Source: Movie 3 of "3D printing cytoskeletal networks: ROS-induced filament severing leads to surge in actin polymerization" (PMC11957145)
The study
The authors work with purified proteins, without cells. They illuminate fluorophores, which can produce reactive oxygen species, and test what this does to cytoskeletal filaments.

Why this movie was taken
It belongs to experiments combining two proteins, rabbit skeletal muscle actin labelled with ATTO 565 and the bacterial actin homolog ParM labelled with Alexa Fluor 488. The methods for these experiments give 2 µM actin (70% labelled), 22 µM ParM (35% labelled), bovine serum albumin and the usual reaction mix, which typically contains methyl cellulose as a crowder. A confocal microscope exposes the sample with both excitation lasers at high intensity; the movie shows only the exposed region. It is a single panel with two overlaid colours, cyan and yellow; the available text does not say which colour is which protein. The printed clock runs from 0 to 1990 s, about 10 s per frame. Scale bar 10 µm.

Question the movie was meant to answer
How do the two labelled proteins behave over time within the illuminated region, and do they behave alike or differently?

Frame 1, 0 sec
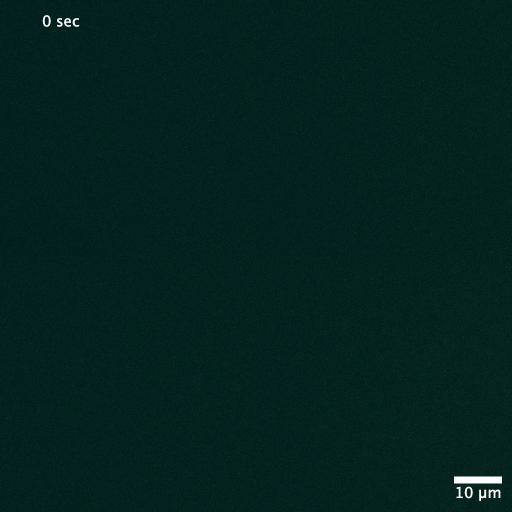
The system is two purified filament-forming proteins sharing one crowded solution: skeletal muscle actin and its distant bacterial relative ParM, each carrying its own fluorophore. Both bind ATP and add subunits to filament ends, then hydrolyse the nucleotide. In other work, actin nucleates slowly, but its filaments persist and treadmill. ParM nucleates readily and its filaments are dynamically unstable, collapsing when the ATP-bound cap is lost unless something stabilises their ends. Methyl cellulose, if present as usual, pushes filaments together into bundles and towards surfaces. With no cell and no listed regulators, any change should come from the proteins, their nucleotide and the light. Strong excitation of both dyes can generate reactive oxygen species, which could oxidise or crosslink subunits, so the experiment asks whether the two polymers respond alike.

At the start, neither protein is gathered into resolvable structures: the signal is weak and nearly even, with no filaments, bundles or clusters even when brightened. Both are probably dispersed as monomers or small oligomers. Both concentrations exceed the usual critical concentrations for assembly with ATP, however, so short, sparse or fast-moving filaments could be hidden in this haze. The frame alone cannot establish that the proteins are unpolymerised.

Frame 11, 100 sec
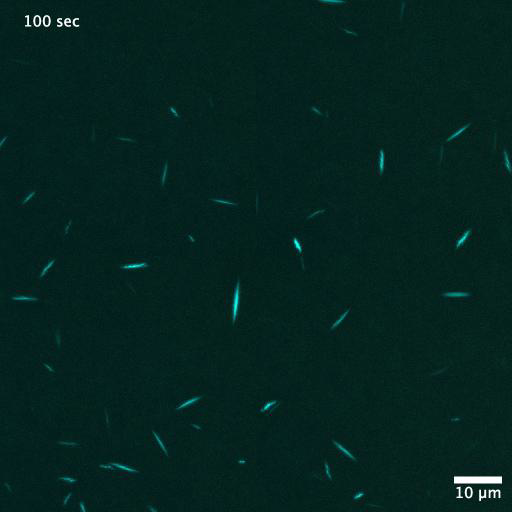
One of the two proteins is now condensing into many separate bundles, while the other stays dispersed. After a lag, a faint first bundle appears at 30 s; a second joins by 50 s, and dozens are present by 100 s, so new bundles are still being initiated. Each is a straight, tapered spindle, as expected if short filaments pack side by side and overlap most at the middle, probably pushed together by the crowder.

The oldest bundle lengthens from about 4–5 µm at 50 s to roughly 9 µm at 100 s, brightening and widening too, so it is recruiting material, as subunits or whole filaments. It also pivots as it grows, so it is not firmly anchored.

The assembling protein is probably ParM: it is abundant, nucleates readily and bundles under crowding, although the signals are not assigned. Light damage might promote this by stabilising filaments or linking them, but ordinary crowded assembly could also explain it, since no unexposed region is shown.

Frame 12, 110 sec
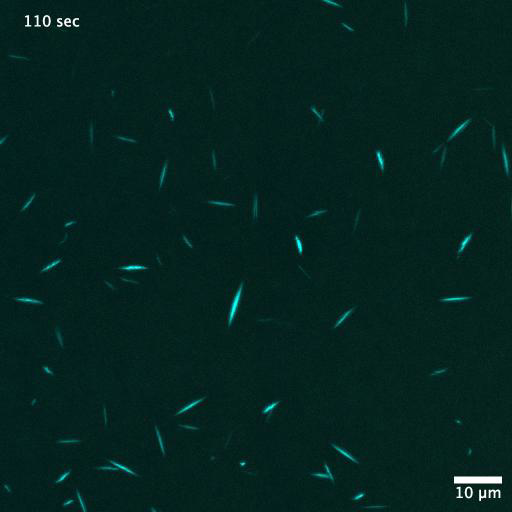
The bundling protein is still nucleating and growing, in young and old bundles alike. New faint, thin spindles have appeared in gaps between the established ones. One young bundle below the oldest has extended from about 6 to 7.5 µm in 10 s, and several others have lengthened visibly. The oldest pivots but also lengthens, from about 9 to 10 µm, close to its average of 0.1 µm/s since 50 s. Older bundles have therefore not visibly capped or drained their local supply of subunits.

Elongation near 0.1–0.15 µm/s exceeds the roughly 0.06 µm/s expected at the fast end of actin filaments at 2 µM. This mildly favours ParM, which is more concentrated here and in other work grows equally at both filament ends (PMC3794156), though bundles could also lengthen by joining or sliding filaments.

Some bundles now touch or cross at angles without visibly zipping together. No clearly traceable bundle collapses, so if this is ParM, bundling or light damage may be protecting its unstable filaments. The other protein still forms no separate structures.

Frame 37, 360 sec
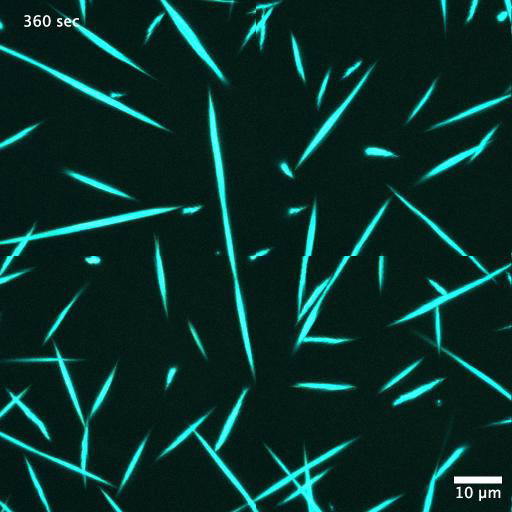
The bundling protein has moved from mainly starting new bundles to consolidating them. New spindles keep filling the field until about 190 s, when roughly a hundred are present; by 360 s about half as many remain, longer and thicker. End-to-end joining contributes: two roughly 30 µm bundles lie nearly in line at 280 s, and by 320 s a single 60 µm bundle spans their positions, too large a jump for the earlier tip growth. Side-by-side merging is likely too, as forked, partly zipped bundles at 240 s give way to one thick bundle. Crowding would favour both by rewarding overlap.

The haze of the first protein darkens until about 360 s, consistent with subunit depletion, though bleaching could contribute. Bundles persist without visible collapse, suggesting their filaments are stabilised.

The second protein now begins to appear faintly along these bundles. Its signal there stays at a constant tenth of the first protein's until about 250 s, probably crosstalk, then nearly doubles relative to it in the middle of the field by 360 s while the right edge lags. It is mostly hidden beneath the much brighter first protein. The horizontal offset across bundles is a scan seam, not severing.

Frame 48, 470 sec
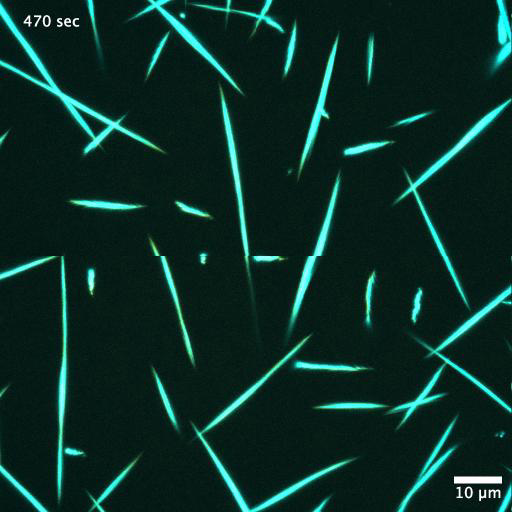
The second protein is now clearly joining the existing bundles rather than building structures of its own, and it does so along their whole length. Its signal is continuous from end to end on many bundles by 430–470 s and strongest where they are thick. Tips and thin ragged bundles look richest in it mainly because the first protein is sparse there and masks it less; only the extreme tips carry a slightly higher share. This favours sideways packing of its filaments onto the bundles, or subunits entering throughout, over growth from the ends. It is probably actin: slow nucleation could explain the long lag. Mid-field bundles have gained about fourfold in its share since 250 s and the right edge about twofold, so a constant bleed-through cannot explain the rise. Accumulated light damage sticking actin to bundles remains possible.

The first protein keeps consolidating: converging bundles fuse into one thick spindle by about 400 s, and another pair merges by 450 s. Its total signal has begun to fall from a peak near 350 s, by bleaching or loss of subunits. One long bundle blurs and vanishes around 400 s, and the 60 µm bundle's lower end dims; both probably tilt out of focus, though disassembly is possible.

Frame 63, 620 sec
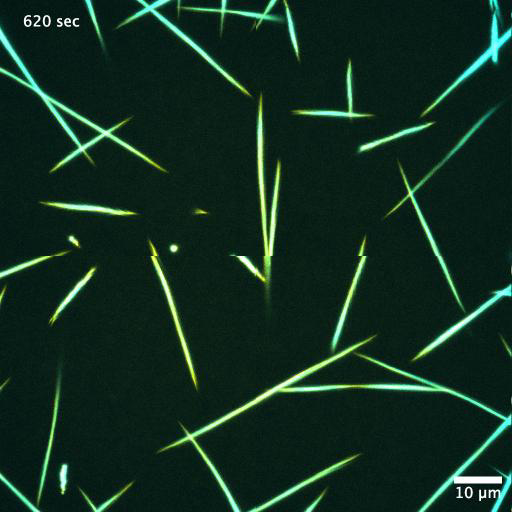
The second protein, probably actin, is accumulating quickly along the bundles, turning most ParM-like bundles into composites. Between 480 and 620 s its signal on mid-field bundles more than doubles, whereas the first protein's falls by about a quarter, so bleaching of the first dye alone cannot explain the changing balance. Bundles near the right edge gain it later and reach about half the mid-field level. Light damage accumulating more strongly in the middle could recruit actin there, although the movie does not measure dose. The second protein's haze rises instead of depleting, which suggests supply from outside the exposed region, unless it is glow from bundles out of focus. Filaments probably pack alongside existing bundles under crowding, which thereby act as scaffolds.

Bundles keep joining. A short bundle contacts the end of a longer one at 500 s and is aligned with it by 520 s; the composite reaches nearly 50 µm. Another pair joins end to end, leaving a thin neck rich in the second protein, as expected if tapered tips overlap. One ragged bundle straightens and roughly doubles in length, though tilting into focus could contribute.

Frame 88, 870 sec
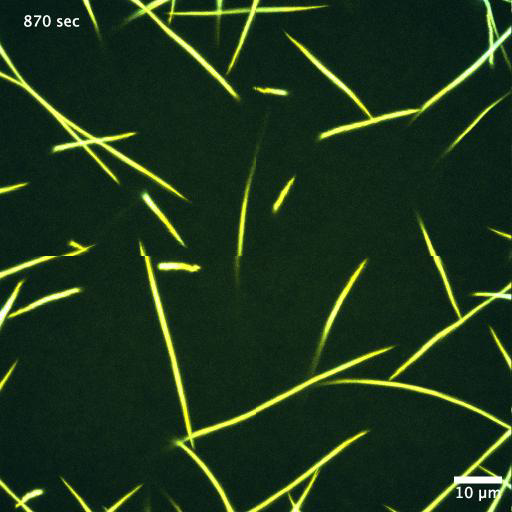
The second protein, probably actin, now dominates nearly every bundle, through two opposite changes. Its own signal rises by more than half from 600 s and levels off by about 800–850 s, so recruitment is nearing a plateau. Over the same period the first protein's signal falls to about a third. That loss may be bleaching or departure of ParM from the bundles; persisting bundles do not prove that ParM has stayed assembled. Bundles at the upper right edge keep more first-protein signal, perhaps because they receive less light or are resupplied from outside.

Bundles still coalesce: the central V-shaped pair closes by 740 s and is one bundle by 790 s, and a forked pair at lower right zips into one by about 740 s. The central bundle's later fading is probably tilt out of focus.

The long bundle left of centre grows from roughly 33 to 44 µm, about 0.04 µm/s on average. This is plausible for 2 µM actin, though sliding could contribute. Growing tips now meet other bundles, and several bundles curve into arcs, perhaps from compression at contacts or because zipping partners pull them out of line.

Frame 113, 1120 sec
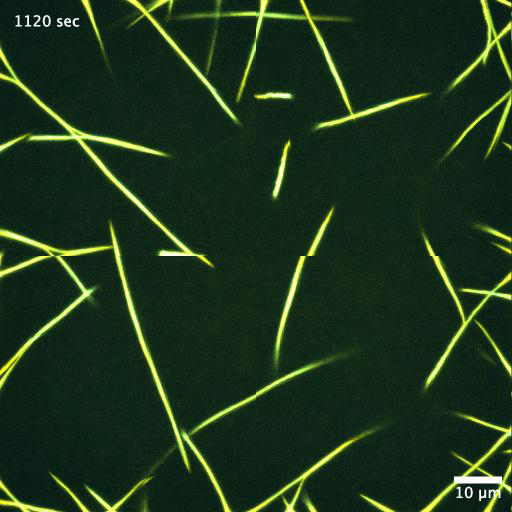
The composite bundles are still growing and rearranging, with no sign of wholesale disassembly. The long bundle left of centre extends from about 44 to 55 µm, again near 0.04 µm/s, and the one right of centre from about 25 to 35 µm, so subunit addition or sliding continues. A short bundle drifts onto an arm of the upper-left fork and is aligned with it by 1040 s. The other arm apparently swings into line with a crossing bundle, consistent with crowding favouring overlap. Not every contact binds: two bundles touching at upper right separate by about 1000 s and meet again by 1030 s, so light has not irreversibly welded that joint. The arched bundle and faint central one blur away, probably tilting out of focus.

The first protein now returns to interior bundles. Its own signal there rises by more than half between 870 and 1120 s while the second's dips only slightly, so bleaching of the second dye cannot be the whole cause. Renewed ParM-like incorporation or exchange of bleached for fresh subunits is likely. The upper-right bundles instead lose about half their first-protein signal and do not gain any of the second, so the middle and that edge are at different stages.

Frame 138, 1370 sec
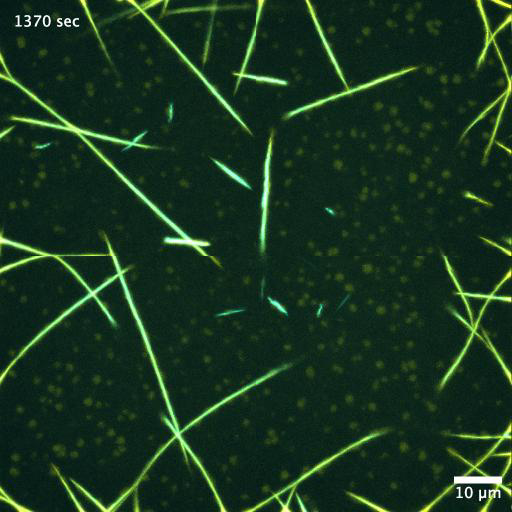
The two proteins now start assembling anew in different forms. The first, ParM-like protein opens a second wave of nucleation. A faint spindle appears in open solution by 1180–1200 s, reaches about 10 µm by 1350 s, and is joined by several smaller ones after 1290 s. The earliest spindle also carries clear second-protein signal, far above the first wave's constant tenth, so that composite forms without a long lag. The first protein's haze has brightened since about 1000 s, which points to resupply or subunit release as the source, although out-of-focus glow may contribute. Light-promoted nucleation is also possible; the cause is not shown.

The second, probably actin, forms dim round foci of 1–2 µm between bundles, clear by 1330 s and more than two hundred by 1370 s. Its haze falls as they appear, as expected if they draw on the dispersed pool. They suggest oxidised aggregates, condensates or surface deposits rather than filaments, though defocus could round their shape.

The old bundles persist while losing second-protein signal and gaining some of the first. Two central bundles overlap at their ends by 1240 s and join by 1290 s; the lower end dims, probably leaving focus. At left, two tip-touching bundles extend past each other and cross without zipping.

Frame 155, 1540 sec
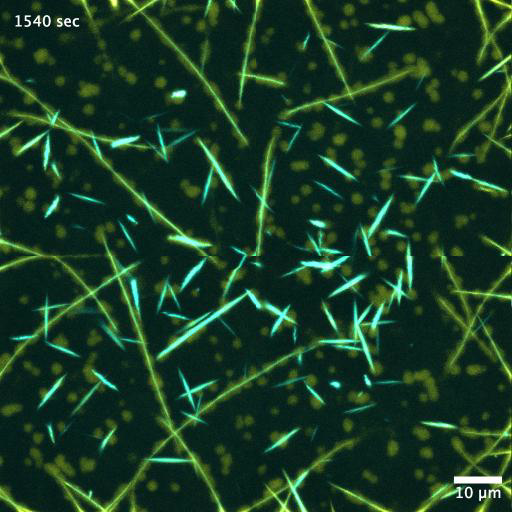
The second wave of assembly by the first, ParM-like protein is now a burst. A handful of spindles becomes dozens by 1480 s and close to a hundred by 1540 s, densest right of centre. Most stay short (3–8 µm), as expected when many nuclei share the available subunits. Light-induced severing could supply these seeds, but no cutting is resolved. Many of the new spindles also contain the second protein, at roughly 0.3–0.5 of the first protein's signal, though others show almost none. Crowding still joins them: two nearly aligned spindles at 1430 s form one roughly 20 µm bundle by 1460 s.

The old bundles keep their layout but dim in both signals, the first most. Their subunits may be feeding the new spindles, or old filaments may bleach while spindles draw fresh protein from outside. The first protein's identity as ParM remains unproven.

The second protein's foci brighten, widen to about 2.4 µm and gather into clumps, some against bundles. Its haze keeps falling, consistent with foci and spindles taking up the dispersed pool. Touching foci keep separate outlines, which favours aggregates over freely merging liquid droplets.

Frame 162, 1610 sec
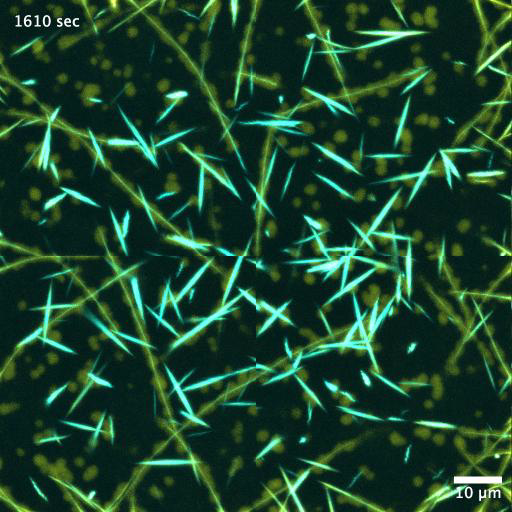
The second wave of ParM-like assembly shifts from mainly nucleation toward growth, though new spindles still appear, such as one beside the central old bundle after about 1580 s. Most established spindles lengthen and brighten: two near the middle go from about 6 to 9 µm and 9 to 11 µm in 70 s, roughly 0.03–0.04 µm/s. That is slower than the 0.15 µm/s of one young first-wave bundle, as expected if many more ends share the subunits.

The new spindles are composites to differing degrees. Those near the top and right edge carry the second protein strongly (about 0.6 of the first protein's signal), mid-field ones less (about 0.4), so it is still able to join bundles.

Denser spindles now meet constantly. Right of centre they form fans and crossings, probably because crowding draws them together while neighbours hinder full alignment. Several also line up along an old composite bundle, which may act as a guide, while others cross it.

Old bundles keep their position but dim and begin to broaden, one from about 1.0 to 1.5 µm, with foci beading along them, so they may be loosening or being coated by aggregate. The spindles gain far more first-protein signal than these bundles lose, favouring fresh supply over simple recycling. The second protein's foci persist and no longer clearly grow.

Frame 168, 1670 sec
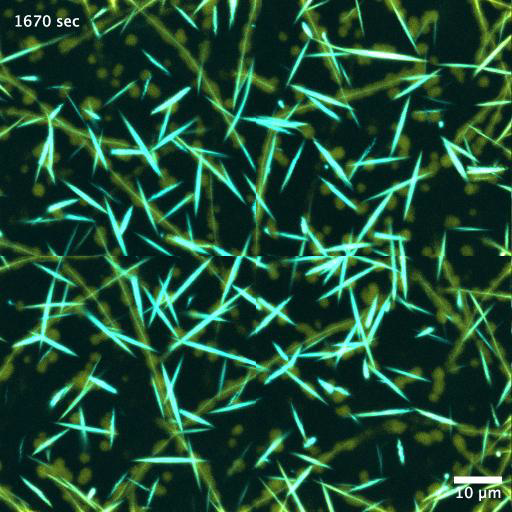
The second-wave spindles are now mostly growing and jostling into a denser network, with only a few new starts in the remaining gaps. Several lengthen by about 2–4 µm in 60 s (one from roughly 7 to 11 µm), or 0.03–0.07 µm/s. Growth therefore shows no clear slowing, so the supply of assembly-competent ParM-like protein is not yet exhausted, although sliding could add length.

Free spindles still turn readily. A 15–16 µm spindle below centre swings through about 30° by 1640 s, with its far end near an old bundle, then settles against a neighbour while lengthening. Near the top, two converging spindles close into one thicker spindle, consistent with crowding rewarding overlap, whereas most crossings stay unzipped.

Old bundles hold their positions as faint tracks. Isolated foci of the second protein shift or disappear between frames while clumps beside old bundles stay, so my surface-deposit idea weakens for the isolated ones; they are probably suspended aggregates.

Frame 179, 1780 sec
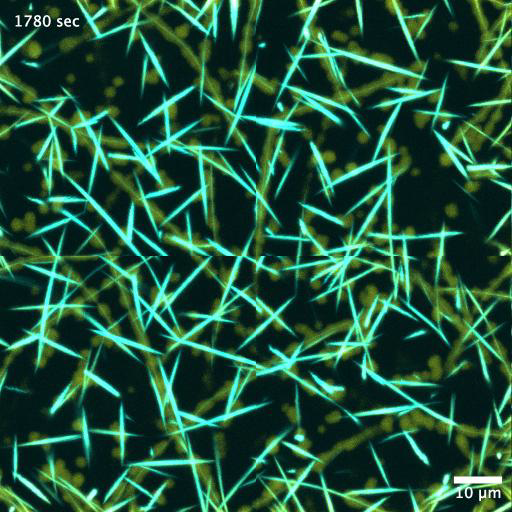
The second wave of ParM-like assembly is turning from many separate spindles into an interlocking network, through tip growth and now frequent end-to-end joining. A free spindle right of centre lengthens from about 14 to 19 µm as it swings upright by 1720 s, lines up with another below, and becomes part of a roughly 30 µm bundle by 1740 s. Elsewhere, single spindles grow from about 12 to 16 µm and 14 to 18 µm over 110 s, near 0.04 µm/s. The total first-protein signal, however, stops rising by about 1760 s, so net assembly may be reaching balance and later lengthening may rely more on joining, sliding or exchange; bleaching that offsets new addition would look the same. New starts are rare, and longer spindles cross without zipping, probably because neighbours now block the turning needed for full overlap.

The second protein remains part of the new spindles, more at the field's edges than in the middle, besides its foci and the broadened old bundles. Its share per spindle drifts down slightly as the first protein keeps adding, so recruitment now lags first-protein growth. That could reflect depletion into aggregates, damage, or bleaching of its dye.

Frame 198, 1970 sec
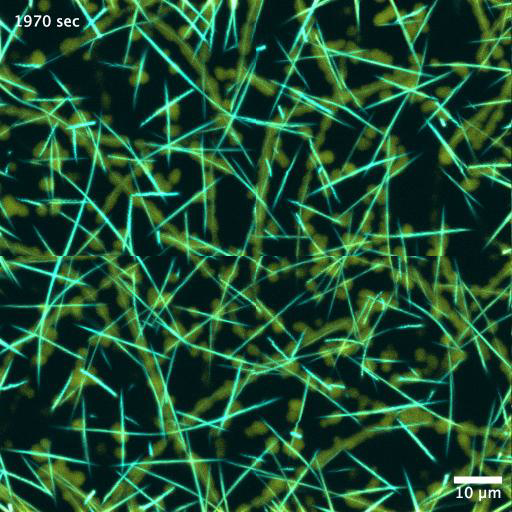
The second-wave, probably ParM-rich, spindles still extend and join into a crossing network, but each now holds less visible protein. From about 1800–1820 s most begin to dim and thin, more obviously after 1880 s, even as they extend: one right of centre goes from roughly 20 to 23 µm, slower than before. At left, a spindle swings into line with a bundle nearly 30 µm long, and by 1840–1880 s they make one of about 50 µm. Thinning with lengthening could mean filaments slide apart or lose lateral partners, through net disassembly or severing, but bleaching without enough fresh protein is equally plausible. No spindle clearly collapses.

Both proteins fade from the spindles together, each by about a third, so the balance on them barely changes and there is no sign of a second, delayed recruitment like that of the first wave. The field as a whole shifts toward the second protein because material rich in it persists while spindles shrink.

The second protein's foci and the broadened old bundles cover more area again and gather into lobed clumps, consistent with continuing aggregation, though thinner spindles also uncover some of it.

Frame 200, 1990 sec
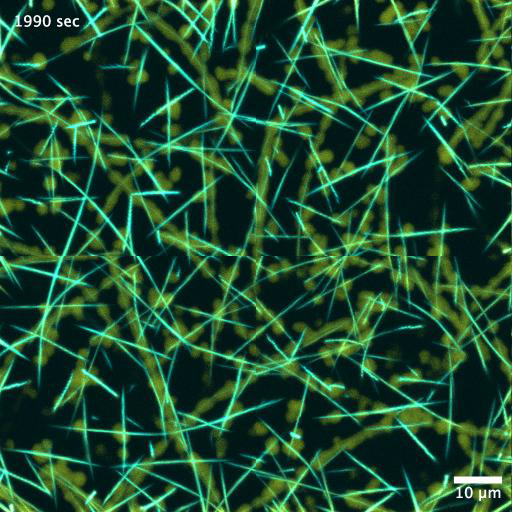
The ParM-rich network has nearly settled on this timescale: over 20 s almost every spindle keeps its position, crossings and neighbours, and any tip growth is too small to separate from flicker. At the recent rates of 0.03–0.04 µm/s, less than 1 µm would be expected, so this does not show that growth has stopped. Spindles still dim slightly, continuing their earlier decline. Only a few less constrained ones pivot, which fits mutual obstruction, and no spindle collapses or zips. The second protein's isolated foci still jostle while clumps along the old bundles stay put, as expected if only the latter are attached.

The run ends with the two proteins partly shared and partly separate. Both are in the sharp, straight spindles, where the first is the stronger signal; the second is also in rounded aggregates and in broad old bundles, about 2 µm wide, that keep little of the first. Oxidation may be driving part of the actin out of filaments while ParM remains assembly-competent, but without an unexposed region or assigned dyes, light's role and the proteins' identities remain inferences.

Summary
Two purified actin-family proteins share a crowded, illuminated solution. Subunits add to filaments, and crowding probably packs these into tapered bundles. At 0 s neither protein shows structures. From 30 s the first protein, probably ParM, nucleates bundles, about a hundred by 190 s, which lengthen, join and zip together. From roughly 300–400 s the second protein, probably actin, accumulates along these bundles, over their whole length and first in the middle of the field. Its signal levels off by about 850 s while the first protein's falls to a third, so by 870 s the second dominates. Composites grow to 1120 s without wholesale collapse, and first-protein signal returns to interior bundles. From 1180–1200 s, with a burst at 1480–1540 s, the first protein forms a second wave of spindles, many also containing the second protein. The second forms rounded foci (clear by 1330 s) as its haze falls, and old bundles broaden from about 1 to 2 µm. The spindles' total signal peaks near 1760–1800 s; they then thin and dim into a crossing network nearly still at 1990 s. Bleaching, focus changes and supply from outside complicate the balance.

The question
The movie answers partly: the proteins behave differently but share structures in both waves. The first nucleates early and again late, making straight bundles both times (100, 470, 1540–1990 s). The second joins the first wave after a delay (360–870 s), enters many second-wave spindles early (1370–1610 s), and alone forms rounded foci and remains in broadened old bundles. Calling the first ParM rests on abundance, fast growth and easy nucleation; the opposite assignment remains possible. In two single-colour movies from the same study, of an unnamed protein, filaments assemble over more than 1000 s and later vanish, and long filaments become shorter and sparser within 66 s. Disassembly under light can therefore occur in related samples, but severing is not resolved here. Without assigned dyes or an unexposed region, this movie cannot show which protein responds to light, or how.

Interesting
1. The first protein assembles in two waves, the second with many shorter spindles (1480–1670 s). Light-induced severing could multiply seeds, or fresh protein could enter; its haze brightens beforehand. That the second wave happens is certain; its cause is not. Vary light dose, add oxygen scavengers, image single filaments for cuts, and seal the exposed volume.

2. The second protein joins the first along whole bundles, after a delay in the first wave but early in the second (360–620, 1370–1610 s). Its filaments may need time to form once, then be available; confidence is high in the pattern, moderate in the mechanism. Swap the dyes, and add the second protein to preformed bundles of the first.

3. Old bundles broaden in place and carry rounded foci, beside sharp new spindles (1610, 1670, 1990 s). Oxidised filaments may loosen and aggregate, though different focal depths could blur them. Confidence is moderate. Take z-stacks, measure recovery after bleaching, and assay oxidation and crosslinking on gels, with each protein alone as controls.

